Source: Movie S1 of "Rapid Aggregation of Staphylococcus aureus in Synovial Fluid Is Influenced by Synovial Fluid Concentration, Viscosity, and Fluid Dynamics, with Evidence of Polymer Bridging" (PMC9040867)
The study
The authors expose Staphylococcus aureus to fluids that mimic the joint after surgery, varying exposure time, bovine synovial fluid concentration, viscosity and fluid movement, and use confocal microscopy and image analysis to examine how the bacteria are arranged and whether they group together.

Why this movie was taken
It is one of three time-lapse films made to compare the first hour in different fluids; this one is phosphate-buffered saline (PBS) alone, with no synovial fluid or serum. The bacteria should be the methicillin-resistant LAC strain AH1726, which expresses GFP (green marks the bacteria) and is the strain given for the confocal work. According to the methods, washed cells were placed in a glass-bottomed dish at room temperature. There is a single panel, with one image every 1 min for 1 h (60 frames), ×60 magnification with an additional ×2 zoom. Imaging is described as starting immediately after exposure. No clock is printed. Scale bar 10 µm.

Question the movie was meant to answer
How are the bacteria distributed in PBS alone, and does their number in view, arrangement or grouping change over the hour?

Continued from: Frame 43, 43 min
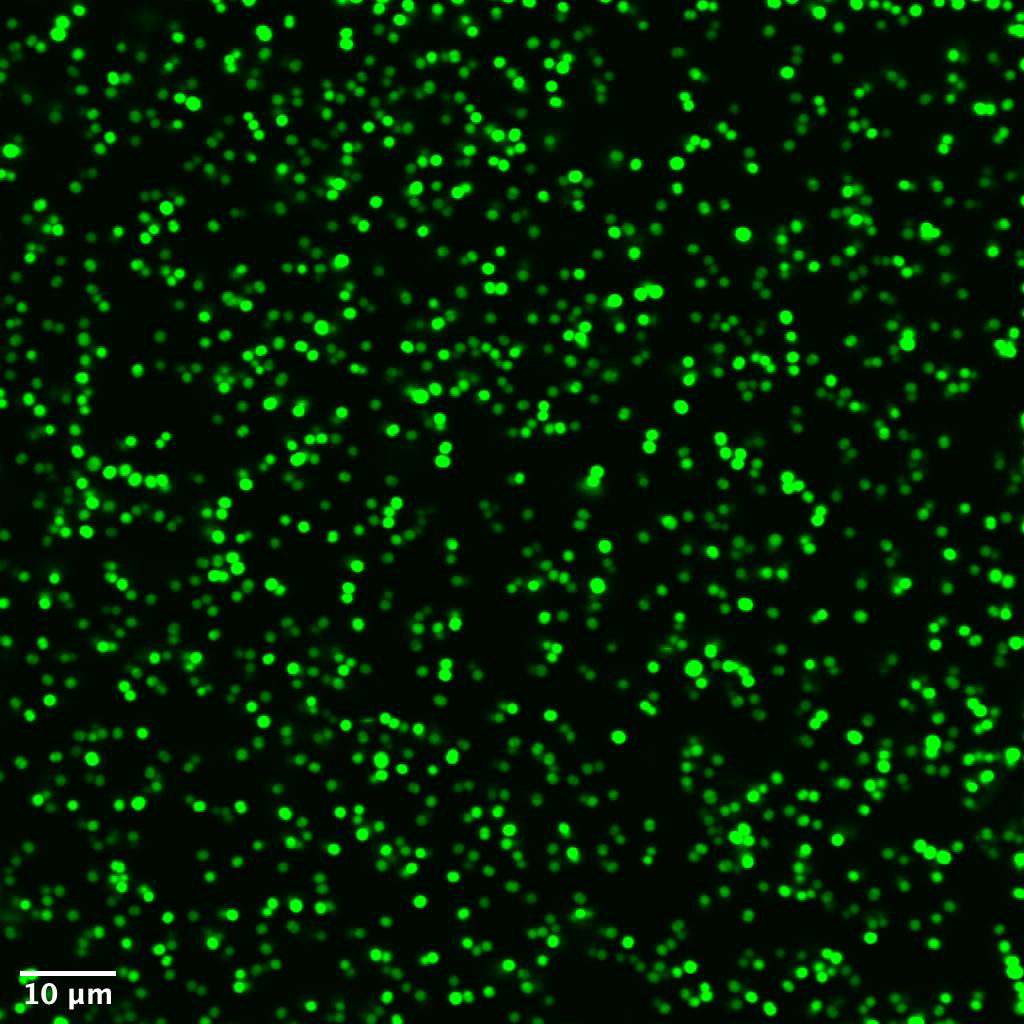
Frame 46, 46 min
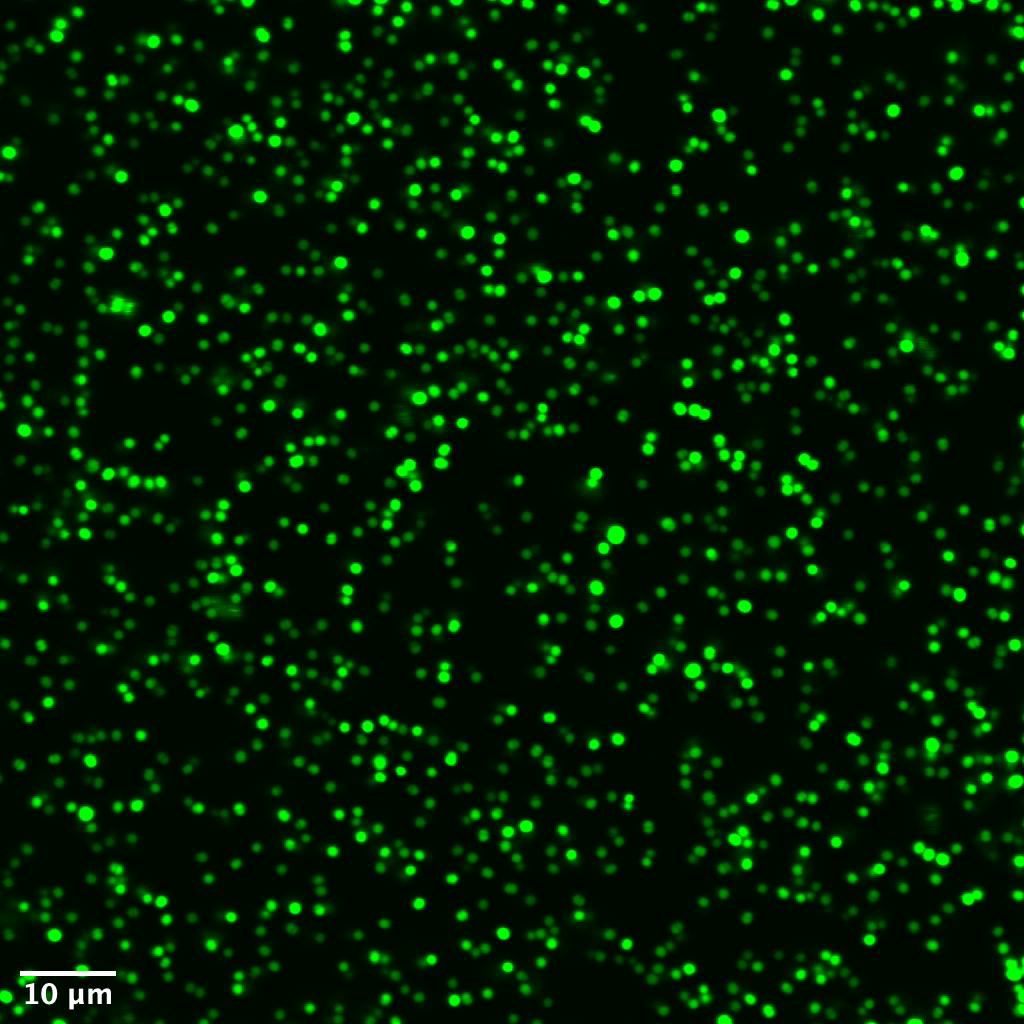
*S. aureus* is still settling from above, and the moment of landing is now resolved for individual cells. Two streaked objects over the upper middle of the field, one at 44 min and one at 45 min, are each followed a minute later by a sharp, bright cell at nearly the same spot. They were probably jostled by Brownian motion until contact with the glass held them. Two more streaked groups on the left at 46 min may be at that stage, though some may drift off again.

Grouping still grows by addition. A compact trio arrives complete beside a resident pair near the centre at 44 min, whereas a single resident right of centre becomes a row of three when two neighbours land beside it at 46 min, without moving itself. An unusually large, bright body that lands by a resident at 45 min could be stacked or unseparated cells, or one very bright cell.

The diagonal trail seen at 43 min keeps its gaps as it dims, so its members are not drawing together.

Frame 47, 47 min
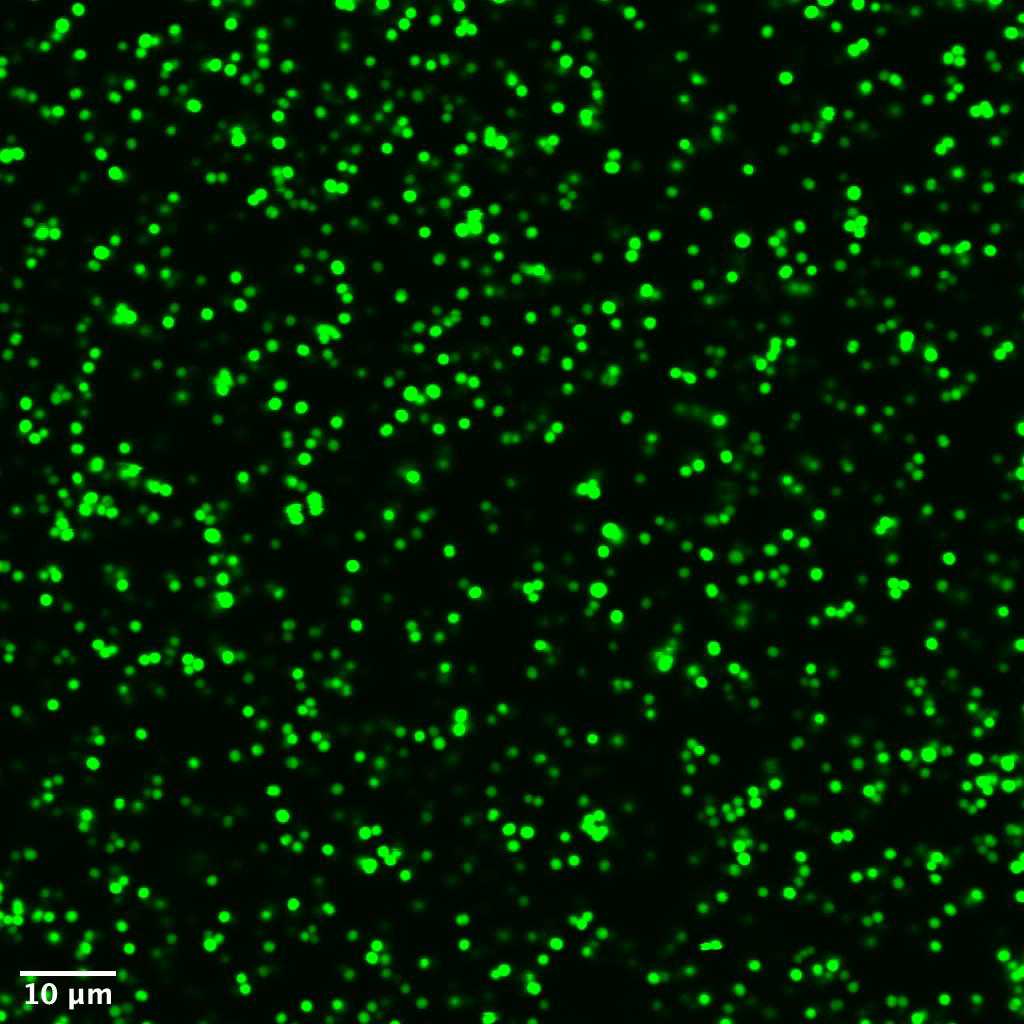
The *S. aureus* layer appears rearranged across the whole field, but as at 26 to 27 min the focal plane has probably jumped while the cells stayed put. Nearly three quarters of the residents fade or vanish from one frame to the next. Most of those lost have a newly visible cell within one cell width, and nearly nine in ten of the newly visible cells lie that close to a resident, in all directions. Those are probably the upper partners of tilted pairs and clumps. About three quarters of the cells seen at 27 min, after the first jump, are in view again at their old positions, which flow or detachment could not achieve. The lower count is therefore not loss.

The row of three completed at 46 min remains as a blurred trail in the same place, with a brighter cell now sharp at its end, so it was defocused rather than broken. The large body from 45 min is now lobed, favouring several touching cells over one.

The cells in view look more clustered because this plane cuts through the upper parts of groups. A compact, ring-like group of several cells fills nearly open fluid below centre, and two bright clumps appear left of centre. All are bright, so they probably landed within the last minute, or were standing mainly above the previous plane. The streaked groups at left become sharper clumps, consistent with landing.

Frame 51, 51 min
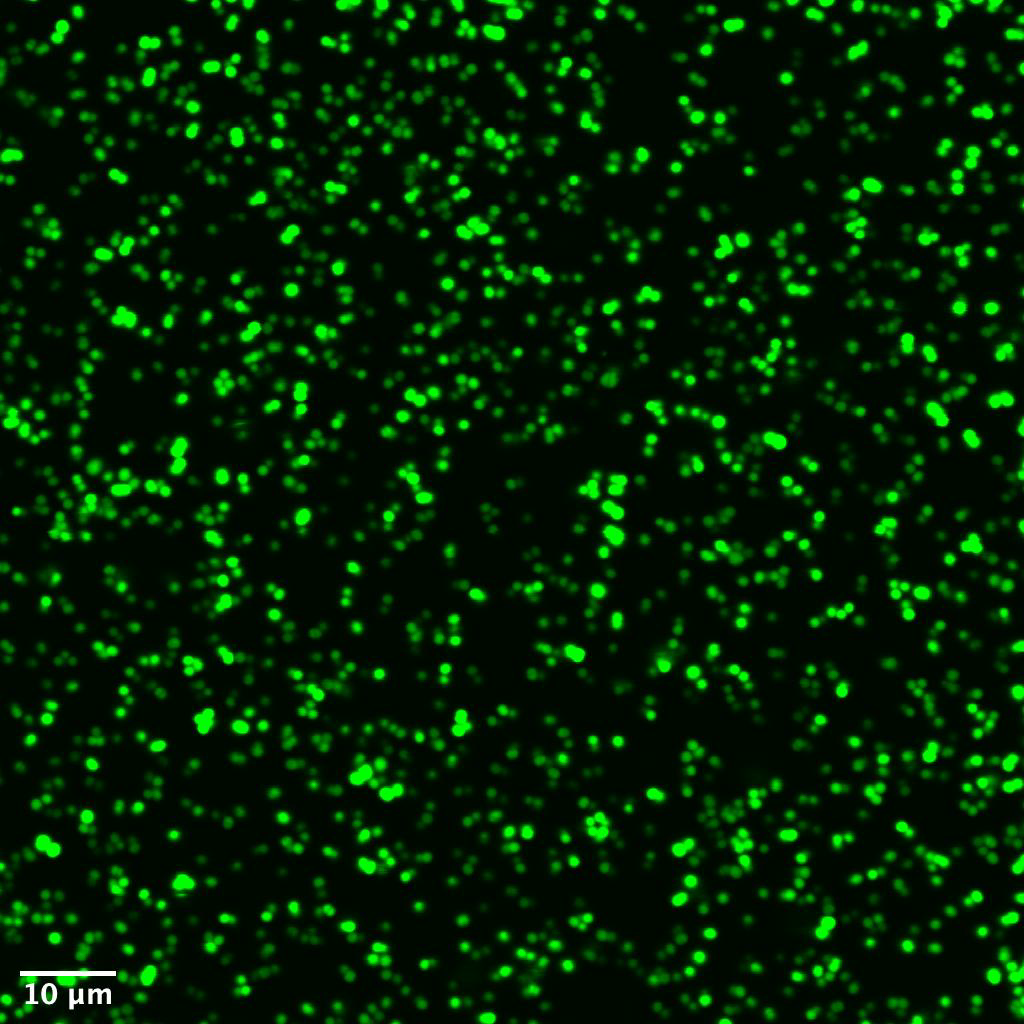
Settling goes on building the *S. aureus* layer, while cells hidden since the focus jump at 47 min come back into view. Many dim cells reappear together between 48 and 49 min, too abruptly for division or landing. They lie where residents sat before 47 min, so they were out of focus rather than lost. Between 47 and 51 min returning residents outnumber fresh arrivals by more than two to one. The row of three from 46 min is among them, back in place with an extra cell at one end.

Preformed clumps still arrive. A compact body lands below and left of centre at 48 min and another beside it at 49 min, and neither then moves closer. A streaked clump at left at 50 min is sharp and held by 51 min. Right of centre, a newcomer lands between two stationary groups and makes a near-continuous column.

The ring-like group keeps its shape, so its cells are stably held, to each other or to the glass. The two clumps noted left of centre at 47 min, however, were probably not settled: one compact body remains there by 48 min.

Many formerly round cells now look oval or doubled, probably because the upper and lower cells of tilted pairs are both partly in focus, not because they are dividing.

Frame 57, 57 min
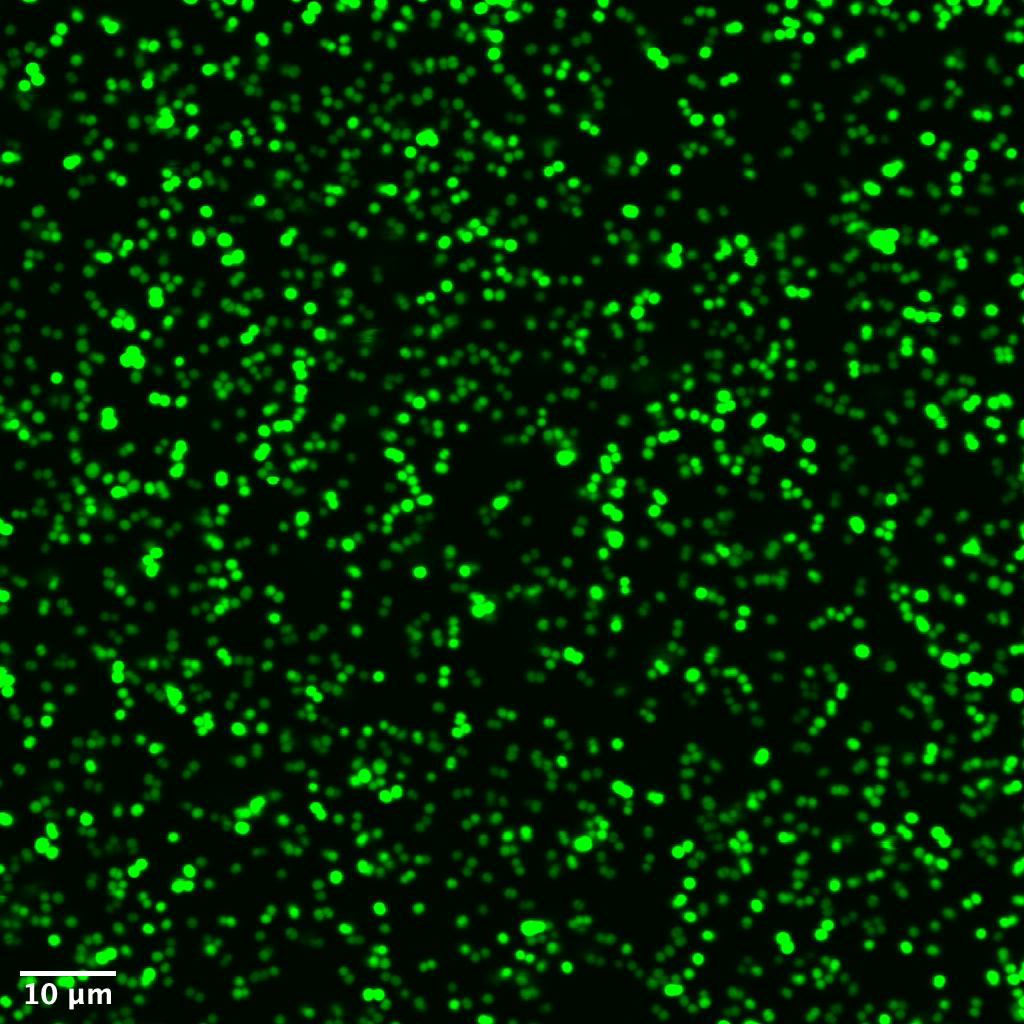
Settling continues near the end of the hour, and *S. aureus* is now building chains as well as clumps, one landing at a time. Left of centre, a resident vertical pair gains new cells at its lower end at 53 min, a pair above it at 56 min and another neighbour at 57 min, making a hooked chain while the original pair stays put. A second row nearby lengthens the same way: a streaked object at 54 min gives way to sharp cells at 55 min, consistent with landing, and a pair joins the other end at 56 min.

Preformed clumps also keep arriving. One at upper right is in place by 56 min, and another on the left appears whole at 57 min. The ring-like group dims in place, and a bright newcomer settles against it.

New landings, still about 25 to 30 a minute, explain only part of the crowding. More of the newly visible cells are dim residents returning to focus in places they held before 47 min, and by 57 min over four fifths of that earlier layer is back. Upper and lower partners seen together make neighbours look closer than they would in one plane.

Older gaps persist and residents do not converge. In PBS, the grouping so far is probably crowding plus small clumps from suspension, though stationary contacts cannot reveal whether cells are bonded.

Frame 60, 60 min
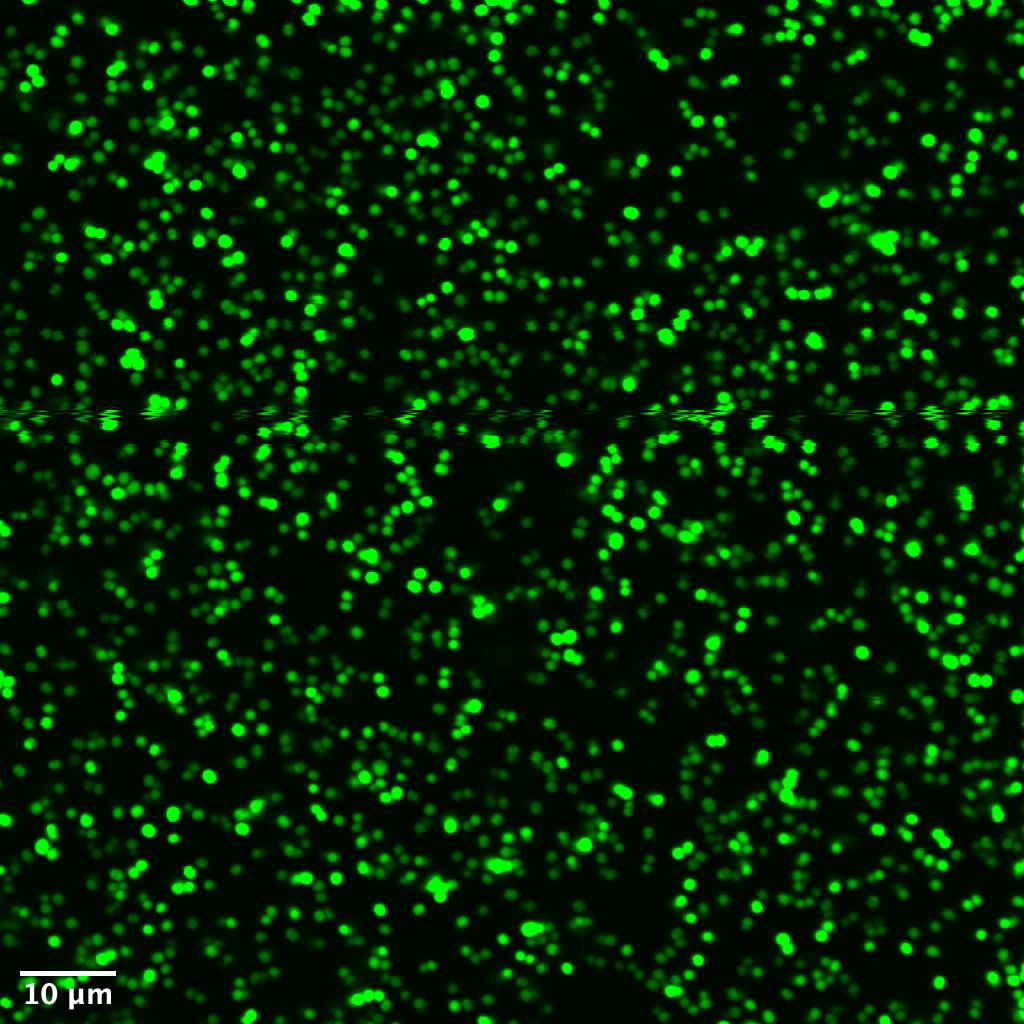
Sedimentation continues to the last frame, so the *S. aureus* layer ends the hour much denser than it began but still lacks large aggregates. Two newcomers at 58 min turn a resident near the centre into a loose trio, and a bright pair landing beside a resident pair at 59 min makes a group of four; the residents stay put. A compact clump appears whole in the lower part of the field at 60 min. A ragged arrival near the right edge, beside sharp neighbours, is probably still jostling.

A brief shake during the final scan jerks a narrow band of cells sideways, yet cells recorded before and after it keep their places. The whole layer has in fact held on well: about nine in ten of the cells seen at 46 min, and at 26 min, are back in view at the same spots. Focus jumps hid them for a time without dislodging them.

In PBS, then, number rises mainly by settling, and grouping by crowding and clumps arriving from suspension. Any division or bonding remains unresolved.

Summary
*Staphylococcus aureus* cannot swim, so in PBS its distribution is set mainly by sedimentation, Brownian motion and adhesion to the glass. At 0 min a few hundred GFP-expressing cells lie scattered as singles, pairs and small clumps. Cells then rain onto the imaged plane, mostly at a steady 20 to 35 newly occupied spots a minute. A steady rate fits settling; growth would accelerate, and division at room temperature without nutrients could not supply this rise.

Newcomers land bright, while residents stay put and dim, through bleaching and slow focus drift together. Groups enlarge when cells land beside residents or when small clumps arrive whole, as at 34, 37 to 38 and 56 to 57 min. At 26 to 27 and 47 min the whole field seems to rearrange, but these are almost certainly focus jumps. Each hides most of the residents and reveals cells within a cell width of them, probably the upper partners of tilted pairs and clumps. The hidden residents then return: 94% of the cells seen at 26 min are back in place by 41 min, and 93% of those seen at 46 min by 60 min. The layer is therefore stably held. A jolt in the last scan also leaves it in place.

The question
In PBS the bacteria stay dispersed over the surface as singles, pairs and small groups. Their number in view rises about five- to six-fold, from roughly 280 resolved cells at 0 min to about 1,560 at 60 min, though the focal level is not the same throughout. Counts at similar levels rise from about 780 at 26 min to 1,180 at 46 min and 1,560 at 60 min. The plateau at 39 to 46 min and the dip at 47 min reflect focus, not an end to settling or loss of cells. Short chains and clumps become more common as the layer crowds, but residents do not visibly converge and no large aggregate forms; open gaps remain at 60 min.

The movie answers distribution and number clearly, at least for the imaged planes. It answers grouping only partly: one plane undercounts tilted pairs, and one-minute intervals cannot separate bonded cells from neighbours or follow clumping in the fluid above. The companion films make the contrast plain. By a rough measure, signal in objects larger than about 7 µm² stays near 14% of the labelled area in PBS, but climbs from 27% to 88% in 10% bovine synovial fluid and from 22% to 68% in 10% human serum. This fits earlier work in which fibrinogen and fibronectin suffice to aggregate *S. aureus* (PMC7164621).

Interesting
1. Some clumps arrive whole (34, 37 to 38, 57 min). They could be unseparated daughters, survivors of washing, or cells that stuck together in suspension without host proteins. Arrival is fairly certain, origin is not. Imaging z-stacks above the glass, with and without gentle sonication beforehand, would test this; mixing two differently labelled populations would reveal new contacts.

2. Cells hold the glass well without host proteins: about nine in ten of those seen at 0 min can be found again at the same spots after 47 min. Salt in PBS may screen the repulsion between cell and glass, letting wall polymers or surface proteins make contact; this is a guess. In other work synovial fluid strongly inhibits attachment to glass (PMC7164621), so aggregation and surface adhesion may trade off. Controlled shear with focus lock, with wall polymer or adhesin mutants and lower salt, would test it.

3. Residents dim while newcomers are bright. Upper cells brighten at each focus jump, so focus is part of it; even at their best-focused moment after the first jump, early arrivals are dimmer than later ones, so bleaching is likely too. Falling internal pH in starved cells could also quench GFP; I have low confidence in that alternative. Imaging previously unscanned fields at 60 min, or varying laser exposure, would test bleaching; a pH-sensitive reporter would test the alternative.

